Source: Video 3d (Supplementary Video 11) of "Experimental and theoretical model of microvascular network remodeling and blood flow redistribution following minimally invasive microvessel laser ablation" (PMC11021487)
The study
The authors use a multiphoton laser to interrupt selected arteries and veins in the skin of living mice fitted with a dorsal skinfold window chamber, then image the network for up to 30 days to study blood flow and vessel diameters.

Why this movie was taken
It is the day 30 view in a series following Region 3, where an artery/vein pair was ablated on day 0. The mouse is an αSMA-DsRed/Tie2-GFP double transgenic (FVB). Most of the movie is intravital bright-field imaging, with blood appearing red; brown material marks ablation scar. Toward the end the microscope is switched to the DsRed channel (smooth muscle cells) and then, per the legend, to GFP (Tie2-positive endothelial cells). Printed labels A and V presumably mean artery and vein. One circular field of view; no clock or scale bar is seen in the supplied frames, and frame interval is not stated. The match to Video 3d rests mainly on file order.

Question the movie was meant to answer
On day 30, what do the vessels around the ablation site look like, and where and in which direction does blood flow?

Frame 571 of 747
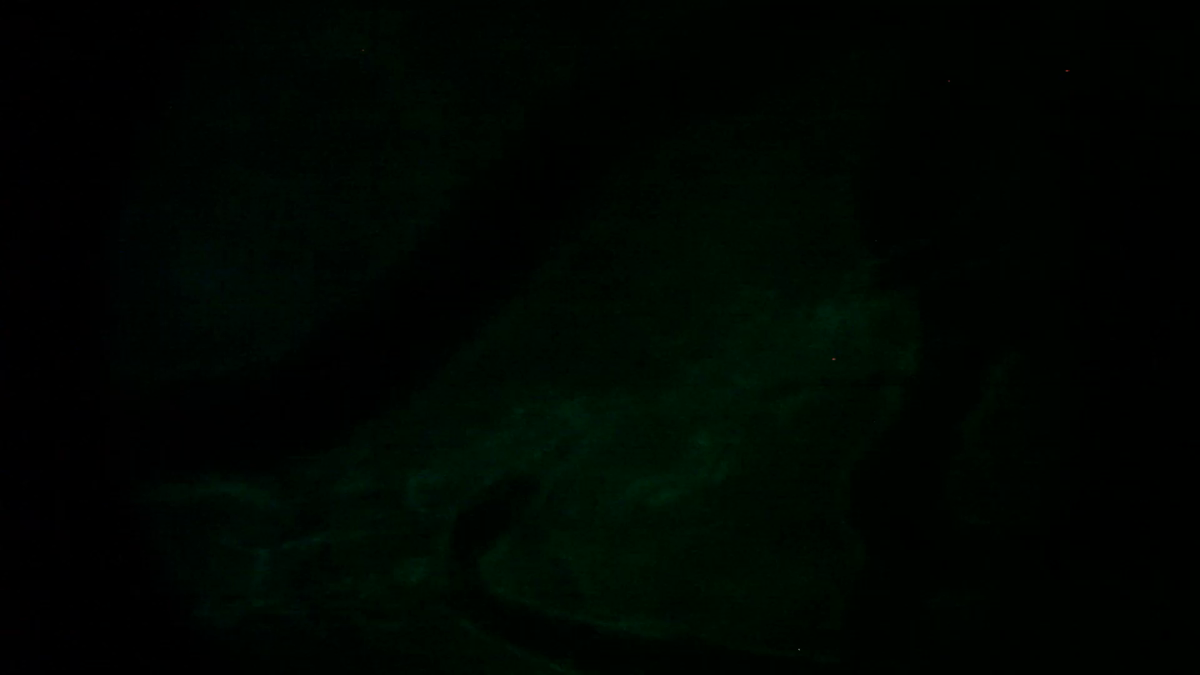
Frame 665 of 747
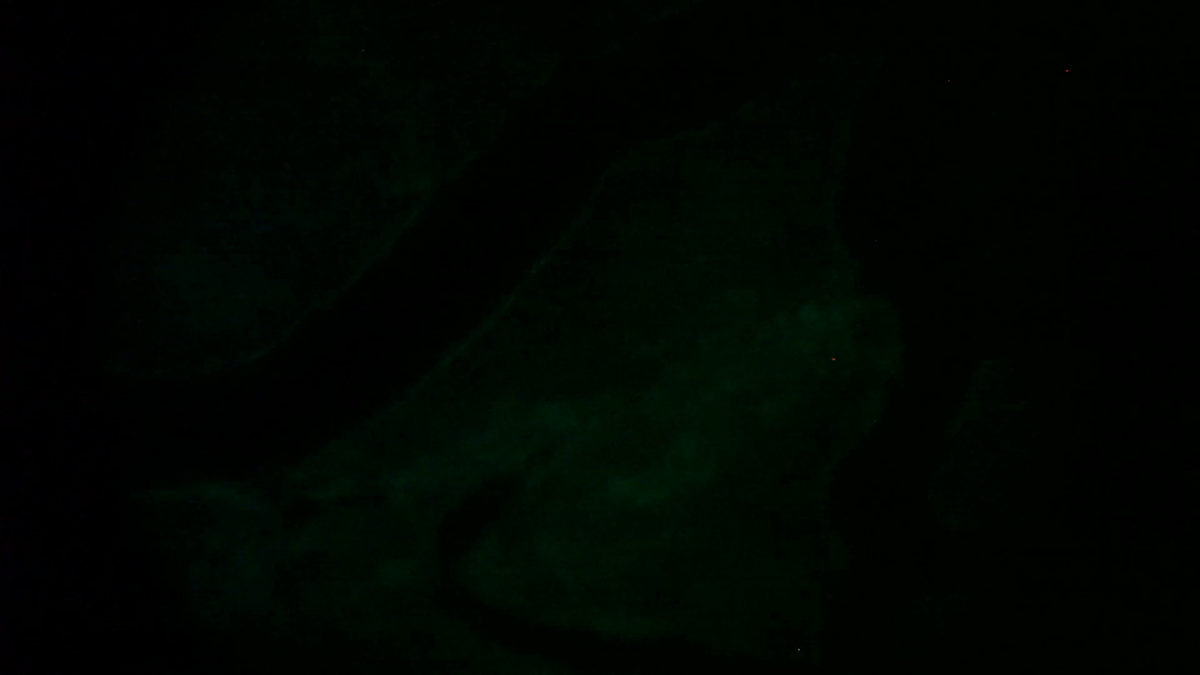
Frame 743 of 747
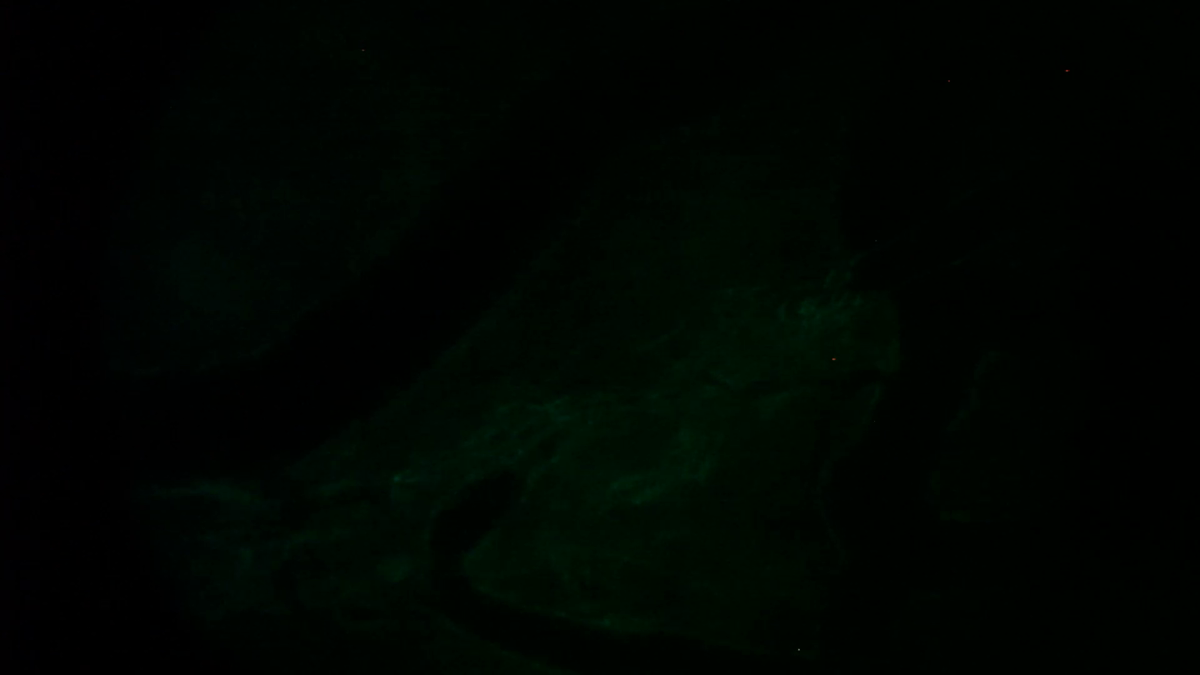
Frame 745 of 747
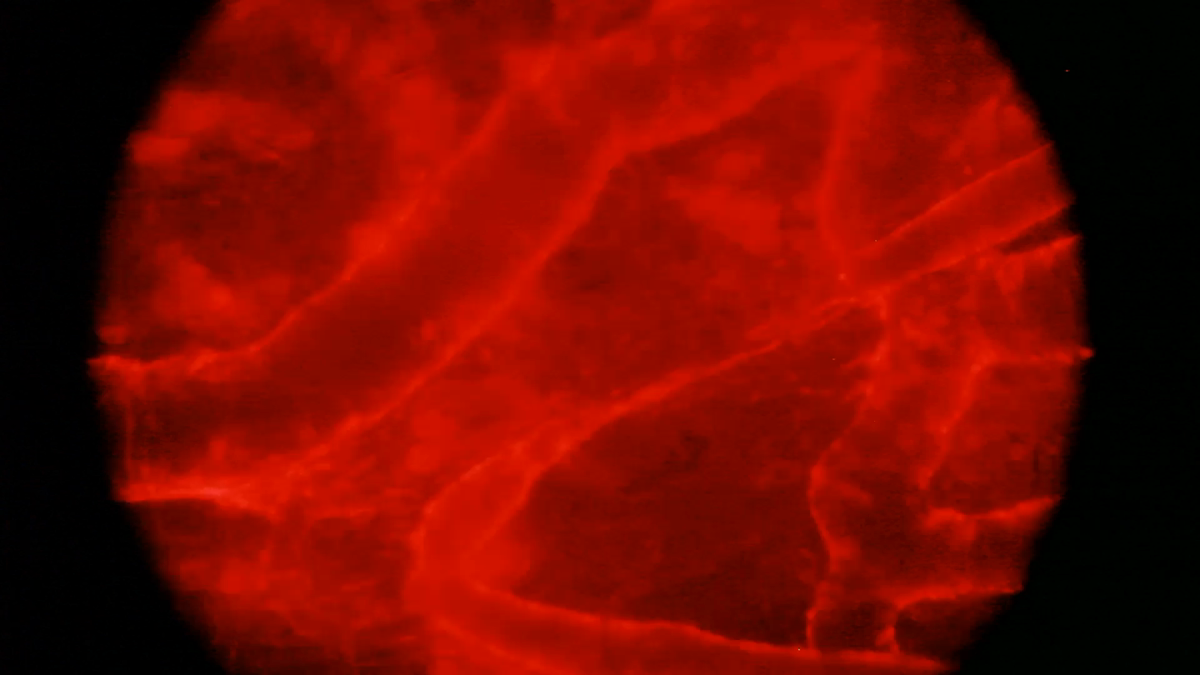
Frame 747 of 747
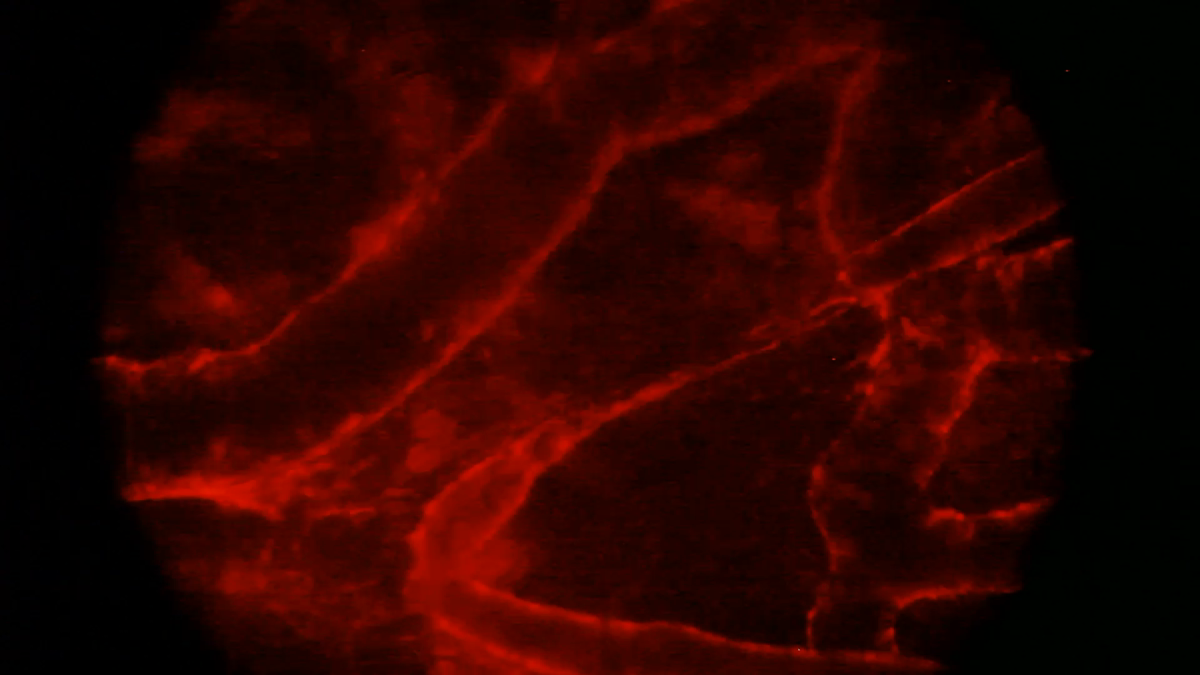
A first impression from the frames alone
A smooth-muscle-positive strand spans most of the arterial gap where bright field shows no large vessel. αSMA-DsRed shows a tapering, nearly straight strand leaving the lower artery's coat and reaching short paired lines near the upper artery. Bright field shows only very thin vessels along this course. Two readings compete: a capillary path that recruited smooth muscle and is becoming an arteriole, or a collapsed mural sleeve of the original artery (a 'ghost' artery) along which thin vessels regrew. The nearly direct line between the two ends makes the sleeve reading worth testing. Either reading would mean the arterial axis is kept at the mural-cell level after its blood column was lost. Lumen continuity is not shown.

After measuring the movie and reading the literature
Muscle-cell line bridges a laser-cut artery gap
In one laser-cut mouse artery a thin line of smooth-muscle signal spans the gap at day 30, is clear in only half of it at day 23 and was not detected at day 6, which favours regrowth over a leftover wall; the source paper already shows and reports it.

The tests that would decide this (cell tracing, a perfused lumen marker, basement membrane stain, depth stacks) cannot be run on these files, and absence at day 6 rests on a test with limited sensitivity.

A laser cut this skin artery on day 0. At day 30 bright field shows two blood-filled ends with only thin vessels between, but the smooth-muscle channel shows a narrow, nearly straight line toward the upper end. It is real: 6 of 6 blocks along a 294-px axis stand 0.37-1.03 above local background (z 7-16). It thins and splits near the upper artery. It partly overlies the thin vessel leaving the lower end, meets the hairpin's bend and runs beside the upper tuft.

The first reader offered recruited muscle or a collapsed remnant of the old coat. In the paper's Fig. 1 the coat is continuous before the cut and interrupted just after it, although scar glare or bleaching could hide some. At day 6, 0 of 6 blocks have wall-like contrast (at most 0.06, against 0.15-0.32 for the upper artery's wall). Against this, z-scores overlap (gap up to 4.3, wall 1.5-3.4) and the lower-stump control was poor, so a faint strand near the lower end could be missed. At day 23, 3 of 6 blocks are clear and the upper three undecided. Shifted-path controls did not discriminate.

Together these favour muscle entering the gap after day 6, about 70%. A surviving muscle sleeve (10%) and scar myofibroblasts (12%) remain. A matrix tube guiding the newcomers cannot be excluded; in the cornea, empty sleeves at 30 days carry no αSMA. The claim that either reading means the arterial axis was 'kept' at mural-cell level is not supported: the evidence favours loss and later return.

This is one gap in one mouse. One of five other movies shows it, in part. By eye, Region 2 at day 30 and Region 1 at day 6 show no comparable strand; Region 3 at day 20 has no muscle channel.

The source paper already reports it. Fig. 3D is this region on this day with an arrowhead on the strand; the text says both cell types migrated in and appeared to connect by day 30, and the Discussion raises sleeves. The preprint agrees. I did not open Figs 4, 6-9 or the image of sFig. 1. What remains new is only the comparison of days 6, 23 and 30, too weak to establish a direction of growth.

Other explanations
Surviving collapsed muscle sleeve: about 10%. For: straight course; imperfect day 6 sensitivity. Against: coat interrupted after ablation, no wall-like contrast at day 6.
αSMA-positive myofibroblasts of the scar: about 12%. For: thin strand in a scar. Against: continuous with the lower artery's coat and runs with Tie2-GFP cells in Fig. 3D. No test excludes it.
Unrelated strands at different depths, or display artefact: about 5%. Against: wide-field and multiphoton views at day 30, and part of it at day 23.
Other: about 3%.
Within the main explanation, an acellular basement-membrane tube may have guided incoming cells; this cannot be told from free regrowth here. The source paper itself suggests sleeves.

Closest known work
PMC11021487 (source; opened): same animal, region, day and strand, reported as migration. Left as new: only a block-by-block comparison of days 6, 23 and 30.
PMC10775362 (its preprint; opened): same statement and Fig. 3 legend.
PMC6863948 (opened): corneal vessels; empty sleeves after 30 days are acellular and lack αSMA and are not reused, partly regressed vessels keep αSMA pericytes. After only 7 days sleeves were partly occupied by CD31 and αSMA cells. Same question, different tissue and cause.
PMC8508942 (listing only, not opened): review of smooth muscle in collateral growth; background.

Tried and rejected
Shifted least-cost paths as a null: did not discriminate and latched onto structures. z-score as the day 6 criterion: failed, gap blocks up to 4.3 against 1.5-3.4 for a visible wall, so contrast and steadiness of position were used instead; that choice was made after seeing the values. Lower stump as day 6 control: poor in haze or badly placed. Late day 23 frames: blurred, replaced by frames 476-490. Region 1 and 2 comparisons are by eye, not measured. Four literature searches on arteriole regrowth, transection gaps and window-chamber photocoagulation gave no closer case beyond the source and its preprint.

